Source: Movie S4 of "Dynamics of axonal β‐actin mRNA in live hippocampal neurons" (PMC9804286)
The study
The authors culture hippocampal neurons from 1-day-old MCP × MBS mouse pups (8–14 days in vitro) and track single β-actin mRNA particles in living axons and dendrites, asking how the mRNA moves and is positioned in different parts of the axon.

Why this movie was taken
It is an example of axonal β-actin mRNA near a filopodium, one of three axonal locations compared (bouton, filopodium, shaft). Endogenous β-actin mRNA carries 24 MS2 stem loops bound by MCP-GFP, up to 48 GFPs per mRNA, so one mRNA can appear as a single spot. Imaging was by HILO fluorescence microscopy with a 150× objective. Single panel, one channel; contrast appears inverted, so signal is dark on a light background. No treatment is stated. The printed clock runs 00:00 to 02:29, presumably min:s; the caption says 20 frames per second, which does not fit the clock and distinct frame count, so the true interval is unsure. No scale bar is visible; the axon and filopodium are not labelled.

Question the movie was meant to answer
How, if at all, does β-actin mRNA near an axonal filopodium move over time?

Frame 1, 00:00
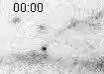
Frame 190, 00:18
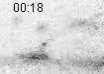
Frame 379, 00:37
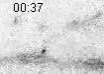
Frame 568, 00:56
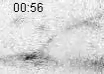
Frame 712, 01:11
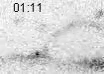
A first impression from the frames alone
One mRNA changes mobility with location: mobile but confined in the neck, nearly still at the junction, then abruptly released. Seen: the particle keeps shifting in the neck from about 00:15 to 00:32, drops into the shaft and returns (00:33-00:36), only creeps at the junction from 00:36 to 00:45, then jumps into the shaft within about a second. A single diffusion coefficient would not readily give both the jitter and the near-stillness less than one shaft width apart. Inference: there is a binding site at the base, possibly actin, and looser confinement in the neck. Known from the background only: the paper compares bouton, filopodium and shaft as locations. A switch between states within one track would be more informative than averages by location.

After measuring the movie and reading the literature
An mRNA pauses once at a filopodium's base
In one movie, a single β-actin mRNA jiggles in the neck of an axonal filopodium, almost stops once for 6-9 seconds at its base, then moves on; the pause is real, but the paper already plots this particle's stop-and-go switching, and apart from that one event the base is no stickier than the neck or shaft.

The claim that mobility depends on location needs several filopodia, an actin channel and a perturbation, none of which this movie offers. The one location test that could be run went against a special site. What can be confirmed is one pause, in one particle, at one filopodium.

That pause is real. The β-actin mRNA moves but stays confined in the filopodial neck from about 15 to 32 s (median step 1.59 px per 0.3 s). It dips into the shaft and returns, then nearly stops at the junction from 35.7 to about 45 s (0.60 px) and leaves within a second. Implanted spots, drift and brightness rule out a measuring artefact as the source of the contrast, although the stillest phase is near the noise floor and the particle shifts by about 2 px at 42 s. A two-state model beats one state, and no slow run outside the pause lasts beyond 1.8 s. Single-diffusion walks in the axon's shape (0 of 240) and correlated walks (0 of 4,000) did not reproduce the pause.

Place explains little beyond that event. Without the pause, slow steps make up 29% of steps at the base, 32% in the neck and 30% in the shaft. At the very same spot at other times the steps are more than twice as large, on 11 steps. On the other side, including the pause makes the base slower than the rest (p=0.038, though p=0.10 against the neck), and the authors' state bar is mostly stationary in the first seconds, near the base/neck boundary. A link with the base is therefore open, not shown. Switching over time between mobile and tethered states fits best; the tether itself is inferred, and actin is untested.

The source paper already plots this. Fig. 2A, middle, shows the same particle's kymograph and an HMM-Bayes sequence of stationary and diffusive states, with its longest stationary block at about 36-42 s and the two states intermingled along the track. Fig. 4 shows docking and more stationary time in actin patches, in other particles. The nearest outside result opened is docking of RNA granules at filopodium bases in Xenopus axons, including dwells under 10 s. What is left as new is the neck-versus-base contrast within one track, which rests on a single event. To settle it, count long dwells at many filopodium bases against matched shaft, with actin co-imaged.

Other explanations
1. A fixed, possibly actin, binding site at the base: about 20%. For: place of the single long pause; slower base with it included (p=0.038); the paper's actin-patch docking. Against: the base is ordinary outside that one event (29% slow steps), and the pause spans two positions.
2. A change in the particle's own state, unrelated to place (translation, motor or scaffold binding): about 35%; consistent, not testable here. The remaining belief in switching does not distinguish place from particle state.
3. Geometric trapping with one diffusion coefficient: under 3%; 0 of 240 simulations, and simulated base steps are not smaller than neck steps.
4. Single correlated subdiffusive motion without binding: under 5%; 0 of 4,000 free simulations, though a walk both correlated and boundary-confined was not simulated.
5. Localisation error, bleaching, focus, drift or codec freezing: under 3%; implants, brightness, drift and the authors' own kymograph argue against it.

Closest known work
Nearest: PMC9804286 (source, opened): same particle, same diffusive/stationary switching. Left as new: only a measured neck-versus-base contrast from one event.
PMC5563073 (opened in passages): RNA granules dock in axon shafts at sites of branch emergence and at filopodium bases, usually >10 s, in 5% of cases <10 s before moving away. Differs: Xenopus retinal axons in vivo, bulk-labelled RNA, tied to new protrusions.
PMC6139529 (opened in passages): β-actin mRNA granules pausing, running and leaving growth cones, and entering filopodia behind EB1. Differs: growth cone, exogenous mRNA; cytochalasin D left mean axonal speed unchanged, a caution against assuming actin.
PMC10914971 (opened in passages): BDNF mRNA becomes stationary at dendritic spine bases after chemical LTP. Differs: dendrite, stimulus, other mRNA.
PMC5783941 (not opened, abstract): neuronal mRNPs alternate static and run phases. Differs: motor-driven runs.

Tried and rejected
Rejected as explanations of the pause: localisation error, drift, brightness or focus change, repeated frames, single diffusion in the observed shape, and a free correlated walk. Location as the general cause was tested and not supported once the single pause is left out. The S5 track jumped between objects and was not used. S2 is heavily compressed and S3's quiet spot faint, so both count only qualitatively. Only every third frame was available; late flashes in S4 (93-98 s) were not followed up.

